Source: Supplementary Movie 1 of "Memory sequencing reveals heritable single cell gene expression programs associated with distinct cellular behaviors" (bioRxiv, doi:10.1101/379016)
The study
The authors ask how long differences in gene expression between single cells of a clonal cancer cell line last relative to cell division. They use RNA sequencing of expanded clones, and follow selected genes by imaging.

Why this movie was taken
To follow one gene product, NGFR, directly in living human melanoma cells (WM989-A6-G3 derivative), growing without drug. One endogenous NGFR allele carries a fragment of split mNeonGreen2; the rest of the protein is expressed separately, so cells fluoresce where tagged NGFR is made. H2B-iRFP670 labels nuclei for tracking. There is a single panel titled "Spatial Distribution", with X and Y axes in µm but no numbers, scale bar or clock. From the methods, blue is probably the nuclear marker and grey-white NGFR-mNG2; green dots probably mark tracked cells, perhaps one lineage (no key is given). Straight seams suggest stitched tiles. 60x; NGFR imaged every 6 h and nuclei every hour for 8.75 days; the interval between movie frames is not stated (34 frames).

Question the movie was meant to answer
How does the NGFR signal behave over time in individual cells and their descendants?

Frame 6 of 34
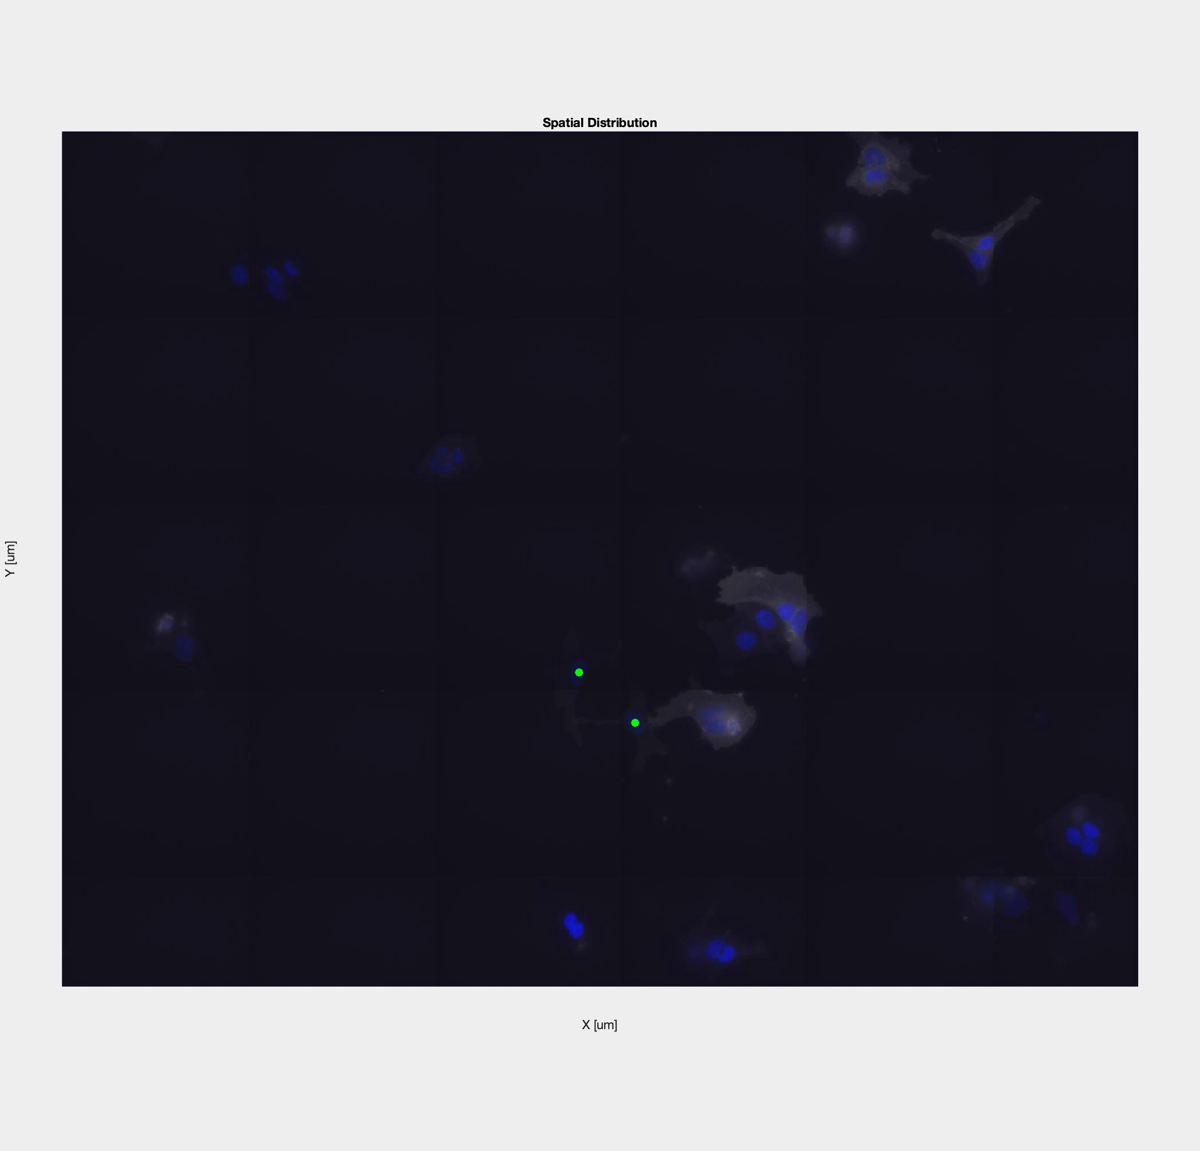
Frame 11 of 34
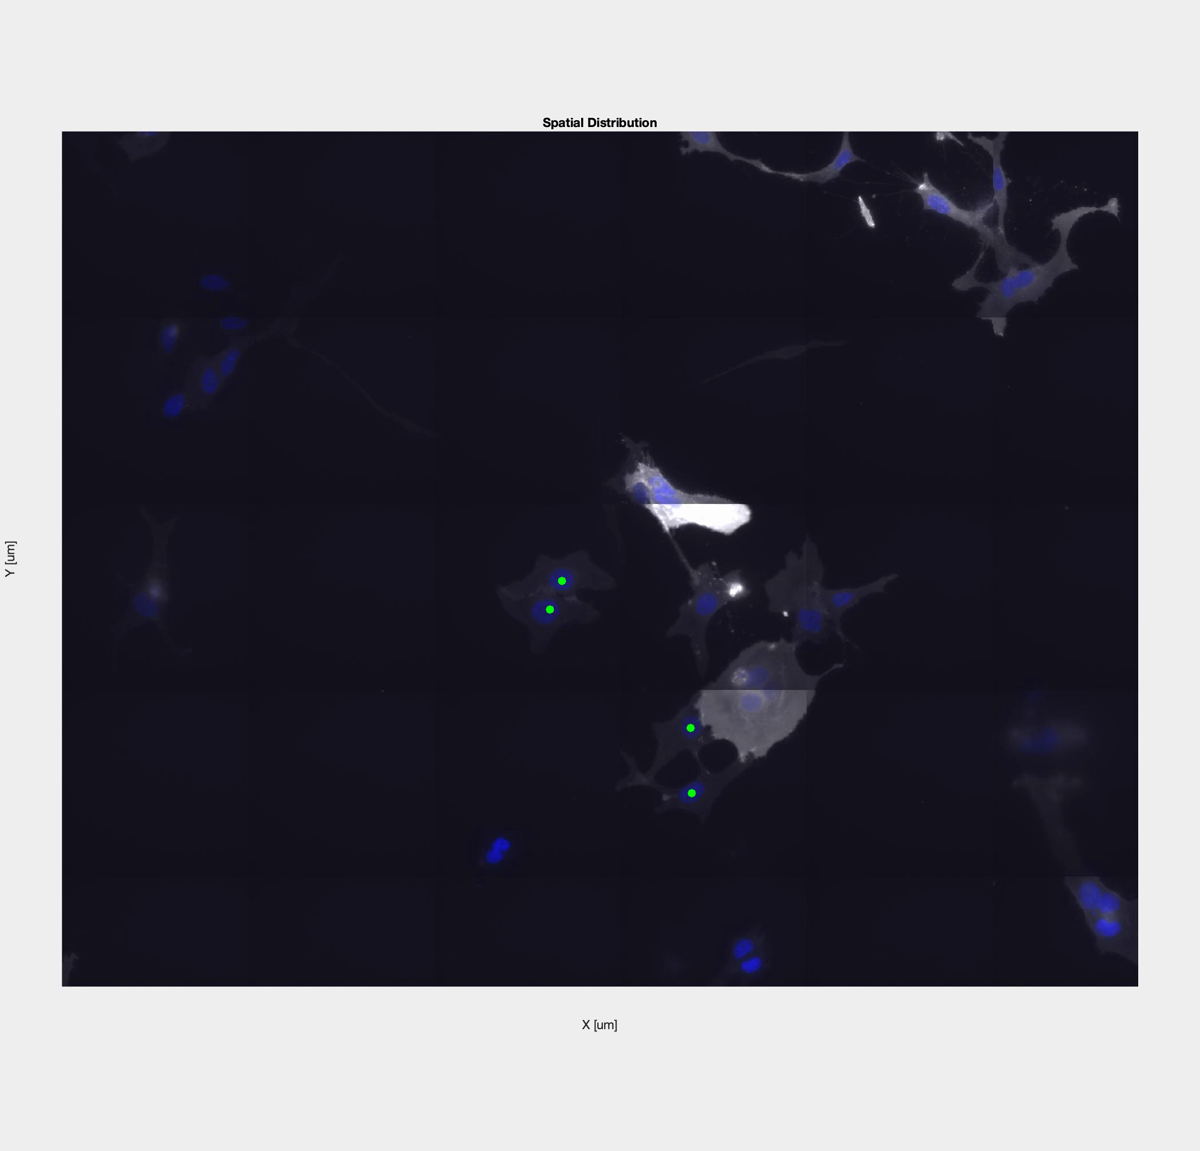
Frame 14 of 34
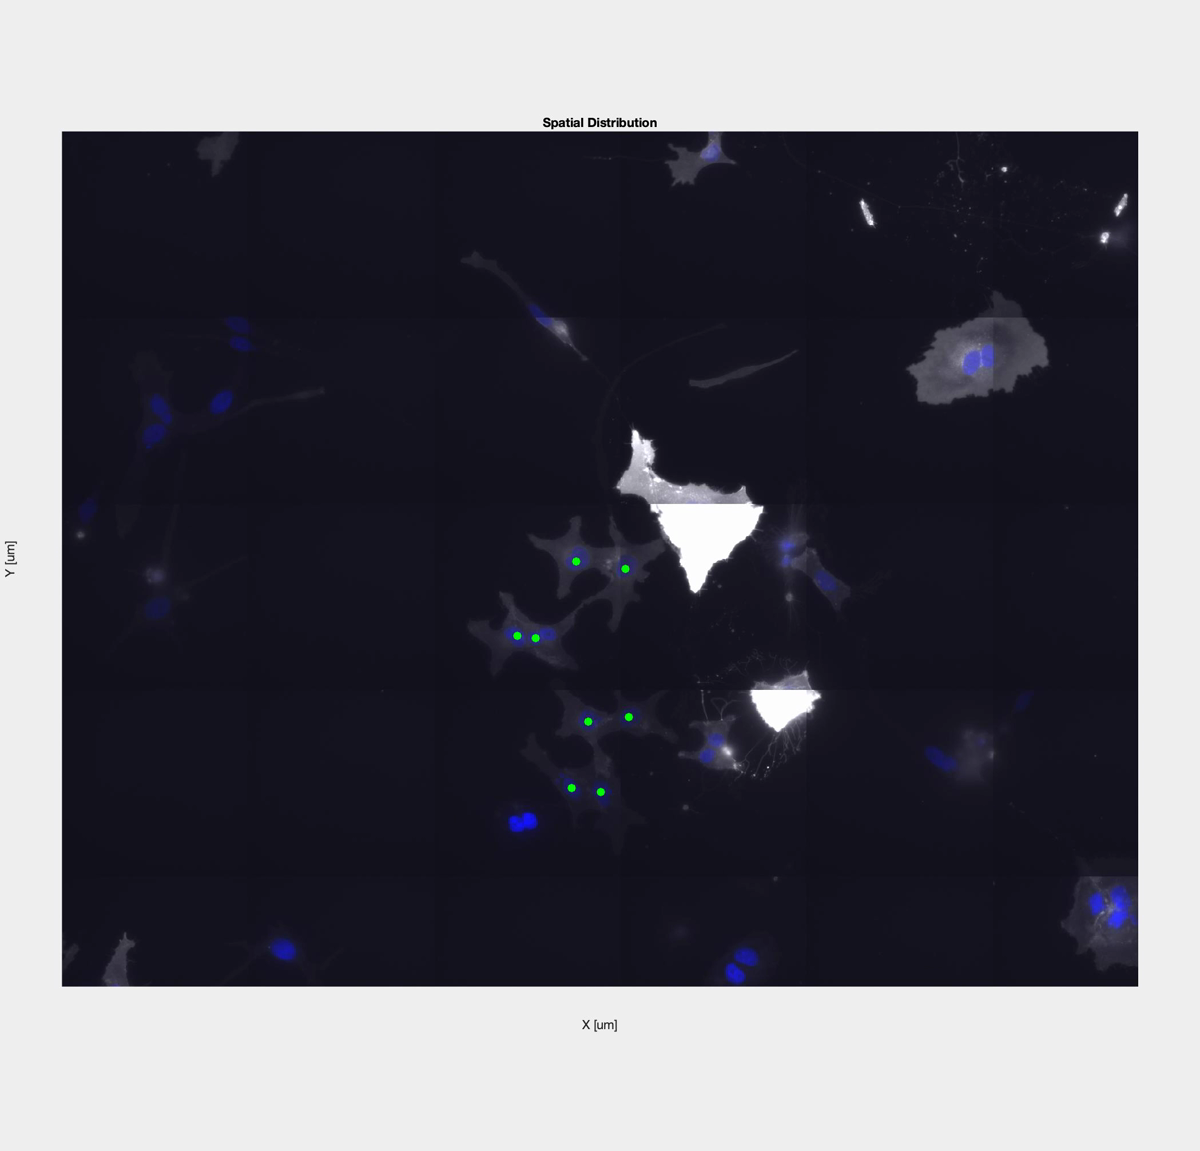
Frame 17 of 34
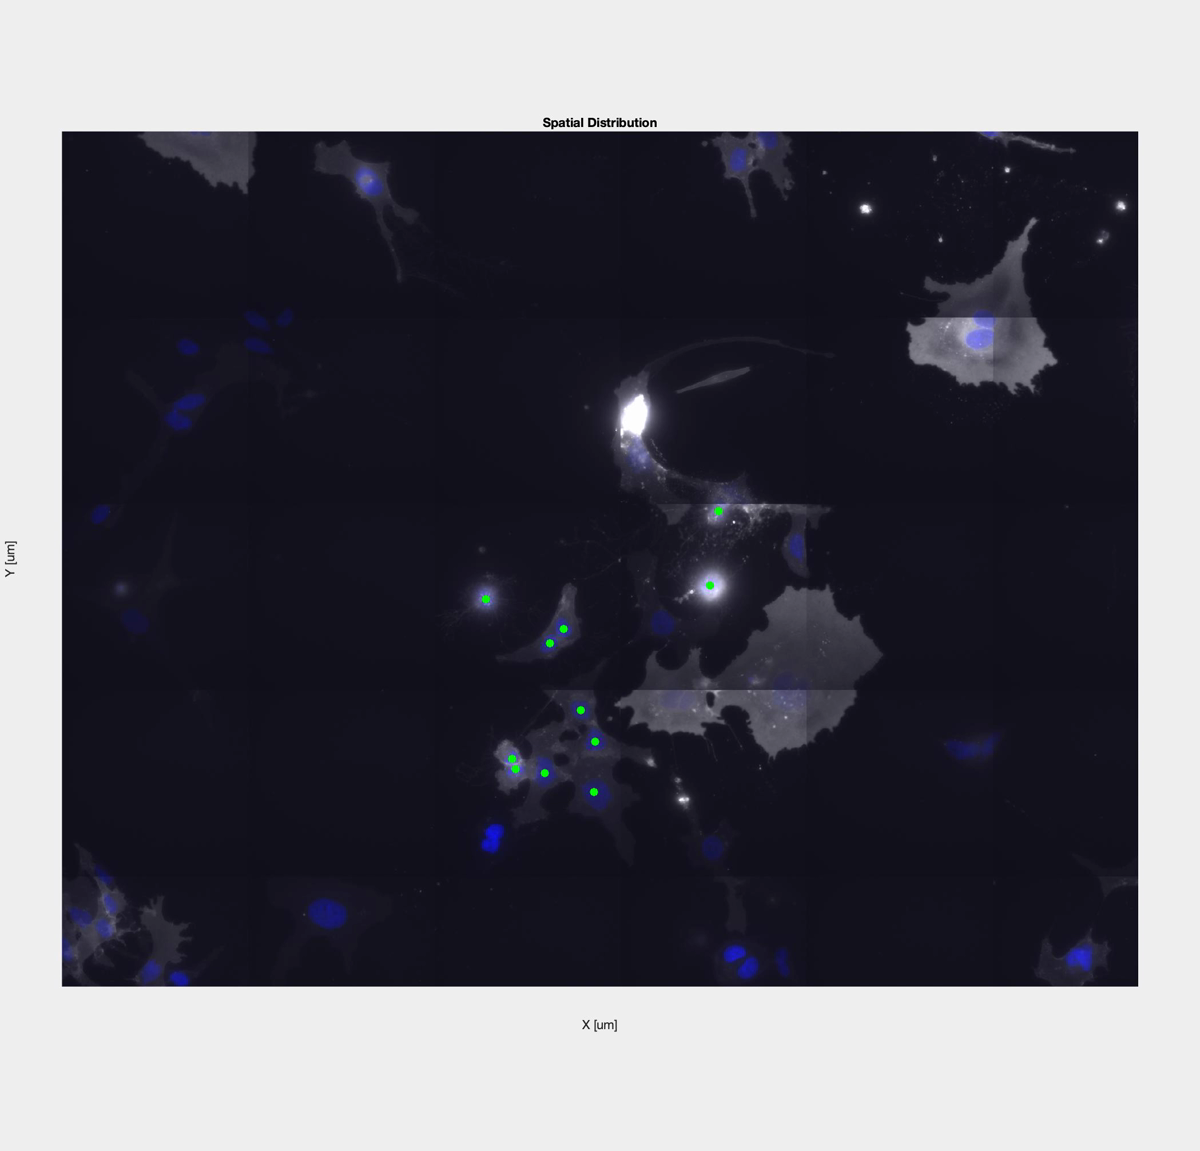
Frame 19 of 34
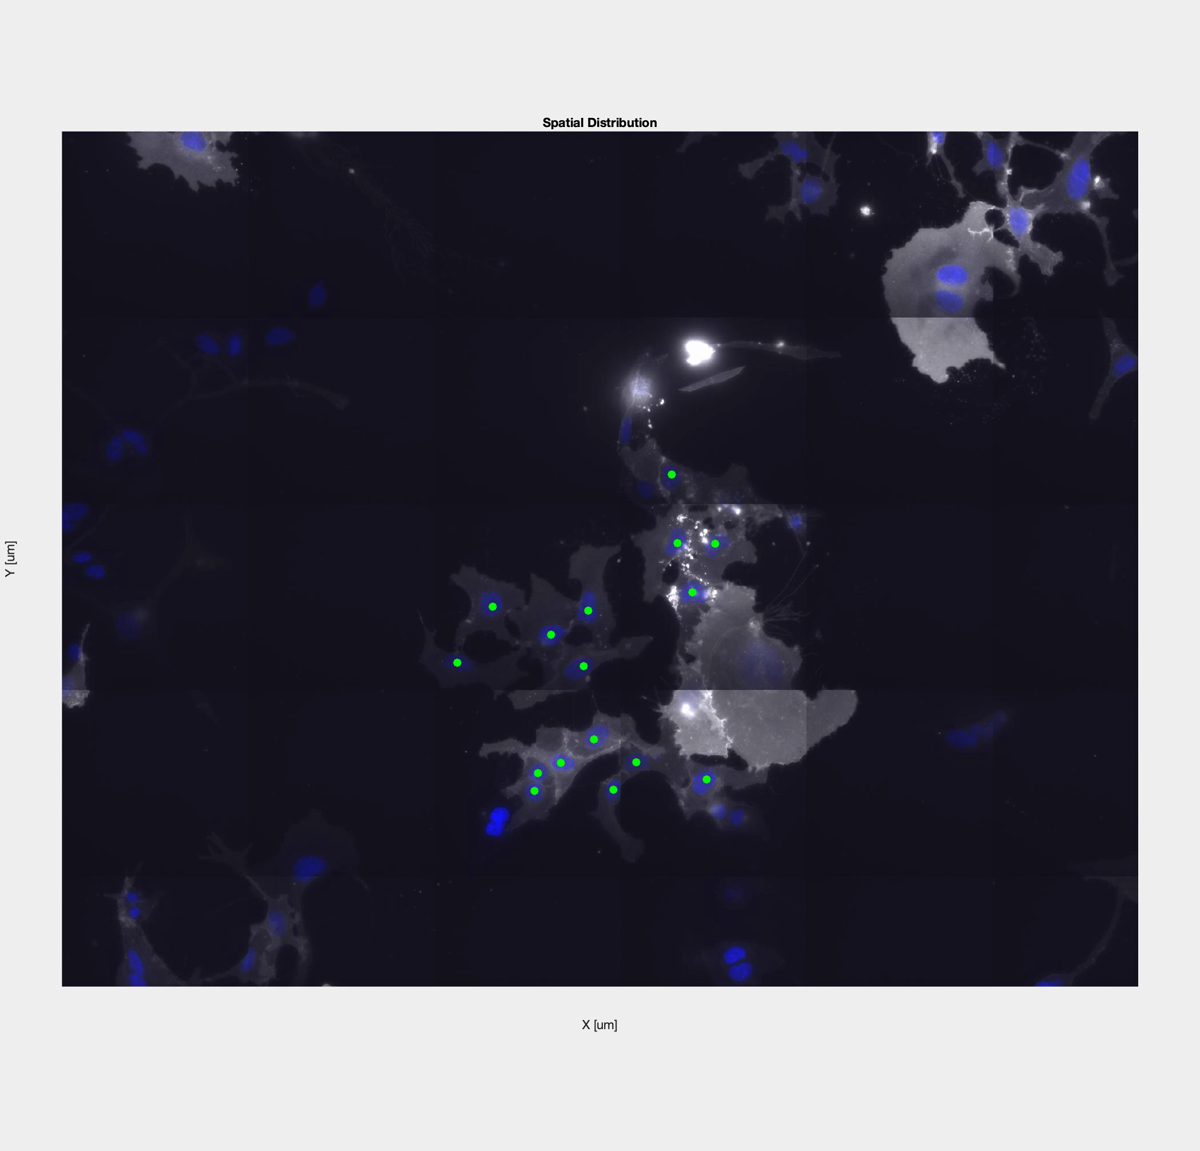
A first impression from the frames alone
Separated relatives share a slow upward NGFR trajectory, as if the trend and not only the level is inherited. Seen: the founder and its first two daughters have almost no NGFR. Over about four divisions both branches climb to a modest level, although they occupy different places, while most unmarked cells stay near background. Established: protein halves per cell at division, so a rise through divisions needs net synthesis. Inference: simple memory would preserve the low state and independent noise would scatter relatives. A parallel climb fits a slow heritable upstream state (chromatin or a transcription factor) already set in the founder or its early daughters. A shared local cue, or slow approach to steady state by a weakly active promoter, could also do it.

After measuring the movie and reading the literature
Both branches of a dim family slowly brighten
All 26 marked descendants of one dim melanoma cell carried more NGFR signal after about five days, but the two branches rose at different times and the paper already plots these curves, so one family cannot show that a rising trend, as distinct from a level, is inherited.

The question is whether two separated branches of one melanoma lineage inherit a rising NGFR trend and not only an NGFR level. The decisive test, slopes of many cousins against position-matched unrelated cells, cannot be run: one lineage is marked and the other cells are untracked.

The rise is real. The movie's straight seams change brightness 2.0-2.5-fold, so I corrected for them. Marked cells above 10 display units go from 0 of 2 (frames 5-7) to 26 of 26 at frame 22. While the W branch is isolated, frames 7-13, its integrated signal per cell rises about five-fold as one cell becomes four. Division dilutes protein, so tagged NGFR, or its split-reporter signal, must be made. The E/S branch gains little per cell until after frame 15.

Whether the trajectory is shared is mixed. W rises steeply up to frame 13 and then levels off; E/S does most of its rising afterwards (log slopes 1.47 and 0.54 per day, then 0.05 and 0.83). Increments correlate weakly (r = 0.21, p = 0.21), though log increments reach 0.44 and log levels 0.75. Some W peaks are a cell lying in bright debris that then rounds up.

Unmarked cells speak both ways. Close neighbours were bright first, 4 of 4 at frame 7, and distant cells rose from 2 of 19 to 16 of 35. Yet at frame 22 only 5 of 12 near cells were above 10 units, so position alone does not match the family's uniform outcome.

Movie 2 repeats the rise in 2 of 2 marked lineages, with unmarked neighbours, before drug; Movie 3 shows 0 of 2. Supp. Fig. 5 plots such lineages.

An inherited trend is not required. A simulated lineage inheriting only its level gave moderate rises in both branches from 37% of low founders, or 70% when chosen for brightness, and related slopes simply from a shared start. Large joint rises were rare, about 1-4%, which counts against this account unless selection from 222 lineages explains it. The inherited-trend reading is unproven, not refuted.

The source paper already plots both branches and their offset in Fig. 2A, without discussing a common slope. Synchronous sister dynamics and a spatial effect were separated formally in mouse stem cells (PMC6418128), and switching lineages were studied in this melanoma line (PMC10628298). What remains is whether onset is timed within groups that include unmarked neighbours; cause and kinship there are untested.

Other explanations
1. Inherited rising programme set in the founder or an earlier ancestor, about 0.2. For: 26/26 marked cells up at frame 22 against 5/12 near and 16/35 far unmarked; Movie 2's two lineages rise together. Against: the branches rise in different windows; one lineage gives no slope statistic.
2. Shared local or culture cue (paracrine, density, post-plating, imaging stress), about 0.2. For: 4/4 near unmarked cells are up at frame 7, before the marked cells; far cells go from 2/19 to 16/35; Movie 2's neighbours brighten together; the authors invoke paracrine signalling or sorting stress for a rise in AXL. Against: by frame 22 only 5/12 near cells are up against 26/26 marked, so nearness alone does not predict it; Movie 3 stays dark.
3. Reporter or measurement as main cause, about 0.1. Heritable change in the separately expressed mNG2(1-10) fragment would look the same; reporter-to-RNA correlation is r = 0.43 per cell area, though the paper validates the line. Seams, debris and contact with bright cells distort single values but not W's clean rise in frames 7-13.
4. Slow approach to steady state by a weakly active promoter: not separable from the best explanation here.

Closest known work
Nearest: source preprint 10.1101/379016 (opened): same cells and curves; it does not interpret the rise as an inherited trend.
PMC6418128 (opened): mouse ES cells with short-lived transcription reporters; separates inherited mean from similarity of dynamics, finds sister dynamics tend to be synchronous and that close non-sisters also show some synchrony for some genes. Same question with statistics; other genes and cells, one to two cell cycles.
PMC10628298 (opened): barcoded WM989; lineages switching from susceptible to primed (EGFR/NGFR-sorted) state, TGF-beta and PI3K as modulators, and a test for an intermediate state in switching lineages. Same line; endpoint RNA, no NGFR time course.
PMC9942930 (opened): review citing the source study's time-lapse switching.
PMC8835814 (passages opened): NGFR reporter in melanoma; no lineage trend in those passages.
PMC7018508 (abstract only): long-range kin correlations in cell-cycle length.
Left as new: only the untested question whether onset is timed within a group that includes unmarked neighbours.

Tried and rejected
Raw ring intensity without seam correction: kept only as a check. The empirical within-tile gradient gave total log change -0.89 against about -0.75 from seams; the seam-derived model was used. Integrated signal was rejected for W from frame 14 and treated with caution for E/S, because masks enclose bright neighbours. Cousin-slope against matched-unrelated comparison: not possible with one marked lineage. My earlier reading that the branches are simply out of step was softened: log increments give r = 0.44 and log levels r = 0.75. My earlier weight on a local cue was lowered, because 26/26 marked but 5/12 near and 16/35 far unmarked cells are up at frame 22. The null model's failure to give large joint rises often is kept as evidence against my reading.

